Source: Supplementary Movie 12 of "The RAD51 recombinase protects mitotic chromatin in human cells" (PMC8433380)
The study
The authors synchronise human cells, release them into mitosis with or without replication stress or drugs, and test how RAD51, DNA synthesis in mitosis and DNA damage relate to chromosome segregation and mitotic timing.

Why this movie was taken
It is one of a set of live recordings comparing drug treatments. A U2OS cell stably expresses mCherry-tagged histone H2B (chromatin; presumably the red signal) and GFP-tagged Lamin B1 (nuclear envelope; presumably the green signal). Cells were synchronised by double thymidine block and release, without aphidicolin in S phase, held at G2/M for 12 h with the CDK1 inhibitor RO3306, then released. The radiomimetic drug neocarzinostatin (NCS, 50 nM) was added directly after release. Single panel, confocal microscope, one image every 5 min; the printed clock runs from 0 to 130 min. Scale bar 5 µm.

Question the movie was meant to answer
How does a cell given neocarzinostatin on release from G2/M arrest go through mitosis, and with what timing?

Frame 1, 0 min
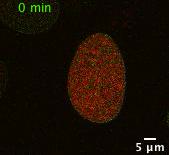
This U2OS cell is poised at the G2/M border with its genome already replicated. H2B-mCherry reports how tightly the chromatin is packed, and GFP-Lamin B1 reports whether the nuclear lamina is intact. Normally, active CDK1-cyclin B drives condensin loading and phosphorylates lamins, so chromosomes condense, the envelope breaks down and a spindle captures the kinetochores. The spindle checkpoint then holds anaphase until all are attached, and lamins reassemble around the daughter genomes. RO3306 has blocked CDK1 for 12 h; washing it out usually lets cells enter mitosis within tens of minutes. Neocarzinostatin cuts DNA, producing double-strand breaks, so the experiment sets restored CDK1 activity against ATM/ATR-Chk1/Chk2 signalling, which can restrain CDK1 before commitment. Breaks made after commitment do not readily stop mitosis, but could delay it or leave acentric fragments and bridges.

For now the cell is still in G2, or at most at the very start of prophase. H2B fills a smooth oval nucleus of roughly 23 by 37 µm, large as expected after a long G2 hold, with only mild clumping and no resolved chromosomes. Small H2B-poor areas are probably nucleoli. A thin, weak Lamin B1 rim follows the nuclear edge, so the lamina appears intact. Neither marker shows DNA breaks directly.

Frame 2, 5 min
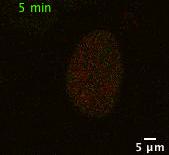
The cell has most likely not yet broken down its nucleus: five minutes after the first image, H2B still fills an oval of about the same size, roughly 23 by 35 µm, with no separate chromosomes and no collapse toward a central mass. The H2B and Lamin B1 signals both drop by about half. Nucleosomal H2B turns over far too slowly to be lost this fast, and the neighbouring nucleus dims in both markers at the same time, so this is a focus or exposure change and not something the cell has done.

The remaining H2B looks patchier, with denser clumps between H2B-poor gaps. That would fit condensin starting to compact chromatin as CDK1 recovers from RO3306, but so dim an image cannot establish prophase. The Lamin B1 rim is no longer crisp, which could mean early lamina loosening but is more simply blur. Nothing here yet shows whether neocarzinostatin breaks are restraining CDK1, because five minutes without clear entry is also expected of an undamaged cell.

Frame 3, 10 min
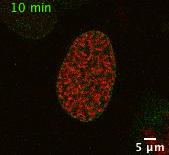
The cell now appears to be in prophase, packing its replicated chromosomes inside a nucleus that is still closed. H2B has resolved into many dense clumps and short thread-like stretches separated by H2B-poor gaps across the whole nucleus, clearly coarser than the mild texture at 0 min. The nucleus still measures about 24 by 38 µm, and a thin, faint Lamin B1 rim still follows its edge. Chromatin is therefore compacting locally, with no sign of envelope breakdown. In other human cells, condensin II, which is nuclear, starts this compaction as CDK1 activity rises, before lamin disassembly; CDK1 freed from RO3306 is probably doing the same here.

The H2B signal has recovered, which confirms that the dimming at 5 min was an imaging effect and supports the early clumping suspected then. Neocarzinostatin has evidently not prevented condensation from starting. Early prophase can still be reversed by damage signalling, however, so commitment will be shown only by loss of the lamina.

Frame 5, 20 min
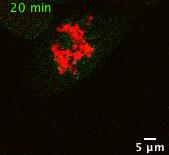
The cell has committed to mitosis and is now in prometaphase. By 15 min the smooth oval outline and its Lamin B1 rim were gone, and the chromatin was deeply notched, so the nuclear envelope broke down between 10 and 15 min. CDK1 and other mitotic kinases have probably phosphorylated the lamins, while dynein pulling from the centrosomes may have indented and torn the envelope. Lamin B1 was only beginning to leak out at 15 min and is now a weak haze around the chromosomes, consistent with disassembled lamina dispersing through the cell.

Between 15 and 20 min the H2B mass shrank from about 25 by 36 µm to 18 by 21 µm and brightened, as condensins compacted the chromosomes and, probably, spindle microtubules gathered them. The gathering was lopsided: the far end drew in by about 18 µm, carrying the mass's centre about 14 µm toward the neighbouring nucleus. The chromosomes curve around H2B-poor clearings, perhaps occupied by spindle microtubules, with no metaphase plate yet.

Neocarzinostatin has not blocked entry at this dose. One small H2B body lies apart: an unattached chromosome, a broken fragment, or one joined outside this optical section.

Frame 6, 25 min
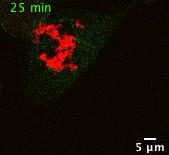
The cell remains in prometaphase, with its chromosomes rearranged but not aligned. The H2B mass spans about 18 by 20 µm, almost unchanged since 20 min, so the fast gathering that followed envelope breakdown has slowed. The separate arms have merged into a more continuous C around one H2B-poor clearing about 8 µm wide. In other human cells, early prometaphase chromosomes often form a ring around the growing spindle, so the clearing probably holds spindle microtubules; a tilted or monopolar spindle could look similar in one optical section.

The chromosomes have shifted by roughly 6 µm, and the small outlying H2B body has moved the same way. It therefore probably belongs to this cell, but it has not rejoined the mass, and whether it is a whole chromosome or a fragment remains open. Lamin B1 forms a diffuse haze across the cytoplasm with no rim, so the lamina stays disassembled. About 10 to 15 min after breakdown, this is not yet an evident delay.

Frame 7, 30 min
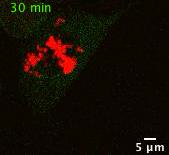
The cell is still in prometaphase, but its chromosomes have begun to sort into an aligning group and a group left behind. The C-shaped mass has opened out: most of the H2B now forms a dense oblique bar roughly 18 µm long and 4 to 7 µm wide, probably a first, crude metaphase plate produced as kinetochores attach to microtubules from both poles. A looser cluster lies about 11 µm to one side, and a small body about 8 µm to the other. These could be chromosomes still near the spindle poles, awaiting transport by motors such as CENP-E, though a tilted ring cut by one optical section could look similar. The unequal, irregular masses argue against anaphase.

Another small body lies further out; which of the two isolated bodies was the outlier at 25 min cannot be told. Neocarzinostatin fragments lacking kinetochores could fail to congress too. Lamin B1 remains diffuse. Unattached kinetochores would keep the spindle checkpoint active, and 15 to 20 min after envelope breakdown is still unremarkable timing.

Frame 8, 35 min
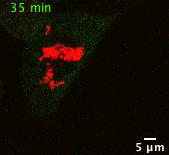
The cell has turned its spindle while consolidating its metaphase plate, but it has not brought in the chromosomes left behind. H2B now forms a straighter, more even bar about 18 µm long and 6 µm wide. The bar and the loose cluster have both swung by roughly 50° in the same direction, with the cluster still about 11 µm away. Such coordinated turning suggests that one bipolar spindle holds both, probably rotated by cortical dynein pulling on astral microtubules. This favours polar chromosomes over the tilted ring considered earlier, although no spindle is labelled.

Only one isolated body remains visible, about 10 µm beyond the plate's other face; the second has joined the plate or left this optical section. The cluster looks too large to be a single small fragment, but broken chromosomes could contribute. Unattached kinetochores there would sustain checkpoint signalling. Lamin B1 stays diffuse, and with no anaphase 20 to 25 min after breakdown, a delay is not yet evident.

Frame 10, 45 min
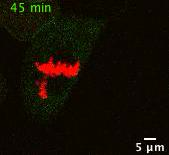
The cell remains in late prometaphase, holding a nearly complete metaphase plate while its last chromosomes stay on one side. H2B in the plate tightened by 40 min. Between 40 and 45 min the plate shifted about 4.5 µm toward the cell's narrow end while that end barely moved, so the spindle was probably repositioned, perhaps by cortical dynein. The cluster moved slightly less far, so the gap nearly closed. It lost its side arm and is now a column about 9 µm long reaching almost to the plate, as if some chromosomes are being drawn inward; a change of optical section could contribute.

The isolated body beyond the other face has disappeared, having joined the plate or left the plane. Short H2B projections now on that face are probably chromosome arms. Sister masses have not separated, consistent with an active spindle checkpoint.

Alignment is slow at 30 to 35 min after breakdown: the vehicle-treated U2OS cell filmed in the same study had gathered a single plate by 15 to 20 min. Anaphase itself is not yet clearly late, and one comparison cell cannot tie the slowness to neocarzinostatin.

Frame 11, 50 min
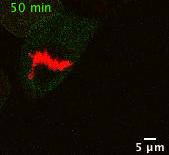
The cell is still congressing its last chromosomes and has not entered anaphase. The lagging column, about 9 µm long at 45 min, has been reduced to a small body roughly 3 µm across, joined to the plate by a thin H2B strand and now reaching only about 6 µm from it. The near end of the plate has thickened, so most of these chromosomes have probably been drawn in, although some could have left the optical section. The strand may be a trailing chromosome arm, or a fragment still tethered after a neocarzinostatin break.

The plate has become bent, perhaps by uneven incorporation. The cell's narrow end has drawn in by about 10 µm, and the plate has shifted some 3 to 5 µm away from that end, possibly cortical rounding or a focus change. Lamin B1 haze is thin beside both plate faces; because farnesylated Lamin B1 can stay membrane-bound, this probably marks membranes excluded from a bipolar spindle.

At 35 to 40 min after breakdown, the cell has now stayed in mitosis without anaphase longer than the vehicle-treated cell of this study, which took about 20 to 35 min. Incomplete alignment plausibly explains the continued checkpoint hold, without requiring a direct DNA-damage arrest.

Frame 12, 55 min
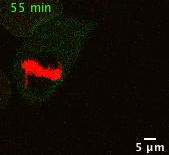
The cell has straightened and compacted its metaphase plate, but alignment still looks incomplete and the sisters have not separated. The bent plate of 50 min is now a more even H2B bar, about 17 µm long and 5 µm thick, probably because balanced pulling from both poles has drawn its kinetochores closer to the spindle equator. It lies roughly 5 µm further toward the narrow end, whose edge has moved only about 2 µm the same way, so spindle repositioning and cell movement may both contribute.

The lagging body no longer appears as a separate clump. A dim, thin H2B streak about 6 µm long now hangs from the same end of the plate. This could be a chromosome seen end to end while congressing, a long trailing arm, or a damaged fragment still tethered; a focus shift could also dim it. Fainter projections on the opposite face are probably arms.

Lamin B1 remains diffuse and weak beside the plate. At 40 to 45 min after breakdown, one unattached kinetochore could still hold the checkpoint, so a neocarzinostatin effect remains unproven.

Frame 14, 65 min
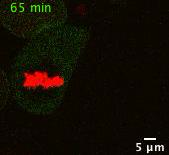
The cell now seems to have brought its last visible chromosomes to the spindle equator, reaching metaphase or something very close to it, but it has not entered anaphase. By 60 min the H2B streak beside the plate was gone and only a small nub protruded from that end; by 65 min no separate body is visible in this plane. This makes a late-congressing chromosome or long arm likelier than a persistently unattached fragment, though material could still lie out of focus.

The plate remains about 17 µm long, but between 60 and 65 min its formerly lagging half widened from about 5 to 6.5 µm. Newly incorporated chromosomes, oscillating kinetochores or a tilt could explain this; without a gap, it is not evidence of sister separation. Since 55 min the plate and the cell's narrow end have both advanced by about 4 µm, suggesting whole-cell movement or reshaping.

Lamin B1 remains dispersed. At 50 to 55 min after breakdown, mitosis is already long beside the vehicle-treated cell's 20 to 35 min to anaphase, and slow congression accounts for much of it. In the same study a cell given aphidicolin during mitosis, with no neocarzinostatin, also left chromosomes beside its plate for over 20 min, so such lagging is not specific to this drug.

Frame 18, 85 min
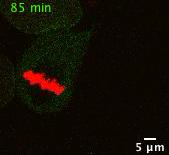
The cell is holding a metaphase plate without entering anaphase. The plate is now about 18 µm long and 4 µm thick. The half that had widened to about 6.5 µm at 65 min has narrowed again, so the broadening was probably temporary chromosome movement or tilt. Between 75 and 85 min the plate turned by roughly 25° while the cell outline barely changed. This suggests that the spindle rotated, probably through cortical dynein pulling on astral microtubules.

From 70 min a small H2B projection stood on the plate's mid-region. By 80 min it was a thin spike about 4.5 µm long, and by 85 min it was no longer visible. It could be a chromosome arm or a stretched, damaged segment that retracted or left focus.

Lamin B1 remains dispersed. At 70 to 75 min after envelope breakdown, with the plate looking aligned for about 20 min, visible congression alone no longer accounts well for the hold. In other human cells extensive DNA damage delays anaphase through the spindle checkpoint, with a Mad2-positive kinetochore persisting (reviewed in PMC6770852), so neocarzinostatin damage is a plausible cause. It is not the only one: a cell of this study exposed to aphidicolin in S phase, without neocarzinostatin, aligned early and still held its plate for about an hour.

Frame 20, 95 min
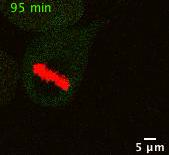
The cell is still held at metaphase, and its sister chromatids have not visibly separated. H2B remains in one continuous plate, about 17 µm long and 4 to 5 µm thick, with no detached bodies in this plane and no return of the spike. Cohesion therefore still appears to resist spindle pulling, with no chromosome scattering to suggest cohesion fatigue. Between 90 and 95 min the plate tilted by roughly 10°, a modest change probably due to continued spindle repositioning. Its shift of about 4 µm largely accompanies the cell outline, suggesting mostly whole-cell movement or drift.

Lamin B1 remains dispersed, with clearer zones flanking both plate faces, consistent with a maintained bipolar spindle. At 80 to 85 min after envelope breakdown, the plate has looked aligned for about 30 min. APC/C-Cdc20 has probably not yet driven enough securin and cyclin B destruction to release separase. Damage at centromeres or kinetochores could prolong checkpoint signalling, as could attachment errors unrelated to neocarzinostatin; H2B cannot distinguish these.

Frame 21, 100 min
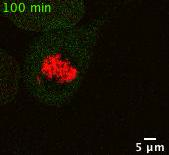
The cell's compact metaphase plate has given way to a broader, looser chromosome mass, the largest change since alignment, but sister separation is not yet demonstrable. H2B now spans about 15 by 9 µm, against 17 by 4 to 5 µm at 95 min, and is mottled and ragged-edged, with no continuous gap between two sets.

This could be the very start of anaphase: separase may have cut cohesin, with sisters parting unevenly while their arms still overlap. Equally, the spindle may have tilted so that the plate is cut obliquely, or kinetochores may have lost alignment through cohesion fatigue after the long hold. The mass has also moved about 4 to 5 µm away from the narrow end while the outline there barely shifted, which favours spindle movement or tilt contributing.

A dim H2B body lies just off one end, perhaps a stray chromosome, arm or neocarzinostatin-generated fragment. Lamin B1 remains dispersed with no rim, so nuclear reassembly has not visibly begun 85 to 90 min after breakdown.

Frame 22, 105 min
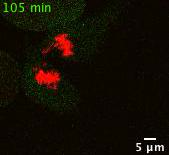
The cell has entered anaphase: its sister chromatids have parted and been pulled toward opposite poles. H2B forms two masses, each about 10 µm long and 5 to 6 µm wide, with centres about 15 µm apart. They lie along an axis roughly perpendicular to the loosened plate of 100 min, so that loosening was probably early anaphase rather than cohesion fatigue; the vehicle-treated cell also broadened its plate in the frame before its sisters parted. APC/C-Cdc20 has presumably been activated, freeing separase to cut cohesin while microtubules draw the sets apart.

Anaphase therefore began about 80 to 95 min after envelope breakdown, and neocarzinostatin has not imposed a permanent arrest. The cell is already dividing: its Lamin B1-filled cytoplasm is cut by a deep cleft that runs from one side past the line between the two sets, leaving a connection only on the other side. This is probably a one-sided cleavage furrow. No lamina rim has formed.

Segregation looks imperfect. A dim H2B strand about 6 µm long trails from one set, with a small body in the gap and another beside the other set. These could be a broken bridge, lagging chromosomes or acentric fragments from drug-induced breaks; a continuous bridge is not resolved.

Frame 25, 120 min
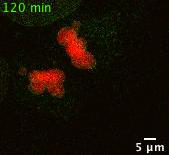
The cell has completed anaphase and is in telophase, rebuilding a nucleus around each sister set while its cytoplasm divides. By 110 min the furrow had left two Lamin B1-hazed cell bodies with only a weak link between them. The H2B masses barely separated further at first, staying about 15 to 16 µm apart until 110 min, then reached about 17 µm at 115 and 18 µm at 120 min, probably as the daughters moved apart. They also swelled, from roughly 10 µm long to 20 µm in one daughter and 15 µm in the other, and dimmed as they spread. Decondensation after CDK1 inactivation probably drives this, with some flattening. One set is notched on its pole-facing side, perhaps where chromatin surrounded the centrosome.

Lamin B1 starts gathering at the chromatin edges by 110 min, overlaps both sets by 115 min and clearly coats them by 120 min as the cytoplasmic haze fades, consistent with dephosphorylated lamin returning to chromatin. Envelope breakdown to a visible lamin coat therefore took about 100 to 110 min, but only about 10 to 15 min of that followed sister separation.

The strand between the sets was gone by 110 min, so no persistent bridge is visible in this plane. However, a small H2B body with apparent Lamin B1 sits beside each daughter, probably forming micronuclei. Neocarzinostatin fragments could explain them, as could missegregated whole chromosomes.

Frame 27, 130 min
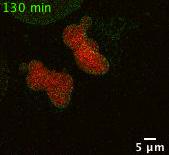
The two daughters are moving from telophase toward early G1, loosening their chromosomes inside re-forming nuclei. Between 120 and 130 min, H2B dimmed and evened out while the main nuclei grew from about 20 to 24 µm and from 15 to 21 µm in their longest dimensions. This fits continuing decondensation and nuclear import behind a resealing envelope, though import is not labelled. Lamin B1 now follows most of each nuclear edge. Both nuclei are lobed, perhaps because the envelope closed around unevenly spread chromosomes; a vehicle-treated cell of this study also rebuilt a lobed nucleus, so lobing alone is not a sign of damage.

The small bodies persist beside each daughter, with faint H2B and Lamin B1 about as strong as on the main nuclei. The one beside the longer nucleus has swollen from about 3 to 4–5 µm, strengthening the micronucleus reading, although a narrow connection to that nucleus cannot be excluded.

So this cell entered and left mitosis in neocarzinostatin, after a prometaphase-metaphase about three times as long as in the vehicle-treated cell and with probable micronuclei. Aphidicolin-treated cells of the study took nearly as long without neocarzinostatin, and each condition is one cell, so the drug's part is suggested but not shown. A furrow has divided the cytoplasm, but final abscission is not resolved.

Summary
Restored CDK1 activity drove this U2OS cell into mitosis, and its later fall presumably allowed nuclei to rebuild. H2B clumped inside a closed nucleus by 10 min, and the Lamin B1 rim vanished by 15 min as the envelope broke down. The chromosomes gathered by 20 min, formed a C around a probable spindle at 25 min and a crude plate at 30 min. A cluster left to one side joined gradually, leaving a small trailing body at 50 min and none visible at 65 min. While kinetochores remain unattached, the spindle checkpoint restrains APC/C-Cdc20, keeping separase inactive and sisters joined. The cell held an apparently aligned plate until 95 min, loosened it at 100 min and had separated its sisters by 105 min, when a deep one-sided cleft, probably the cleavage furrow, already cut the cytoplasm. Lamin B1 gathered on both chromatin sets from 110 min and coated them by 120 min. By 130 min the daughters had decondensing, lobed nuclei, each with a small adjacent body that is probably a micronucleus.

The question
The movie answers how this cell passed through mitosis: with neocarzinostatin added on release it entered, divided its chromosomes and rebuilt two nuclei. It took about 80–95 min from envelope breakdown (10–15 min) to anaphase (95–105 min), and about 100–110 min to a lamin coat. The vehicle-treated cell of the same study took about 20–35 min from breakdown to anaphase, so this mitosis is roughly three times as long. The extra time lies before anaphase, in slow congression (30–65 min) and a metaphase hold (65–95 min); lamin returned about 10–15 min after sister separation, much as in the vehicle cell. Whether neocarzinostatin caused the delay is not settled. Two cells without it, given aphidicolin in S phase or in mitosis, took about 75–85 min. Each condition is one chosen cell, no damage marker is imaged, and time from release is not shown.

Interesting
Each daughter has a small body with weak H2B but Lamin B1 about as strong as on the main nuclei. In other cells, chromosomes missegregating outside the central spindle, or near the poles, form micronuclei with near-normal Lamin B1, whereas those in the midspindle recruit less (PMC8605325). A stray body already lay off one end of the chromosome mass at 100 min, which fits a peripheral origin for at least one. They could hold acentric fragments or whole chromosomes. Centromere and γH2AX staining after live imaging, with z-stacks, would test this.

The plate stayed aligned for about 30 min before anaphase. Extensive DNA damage in mitosis can delay anaphase through the spindle checkpoint, with a Mad2-positive kinetochore persisting (PMC6770852); slow APC/C activation is an alternative. The hold is clear in this plane; the cause is a guess. Imaging Mad2 and cyclin B1, then adding an MPS1 inhibitor, would separate these.

A neighbouring nucleus can be followed at the field's edge through every frame and never condenses. It could be held in G2 by damage signalling, but interphase neighbours also appear in movies of the study without neocarzinostatin, so a cell that escaped synchronisation is at least as likely. A wider field with a FUCCI reporter and ATR or Chk1 inhibition would test this.

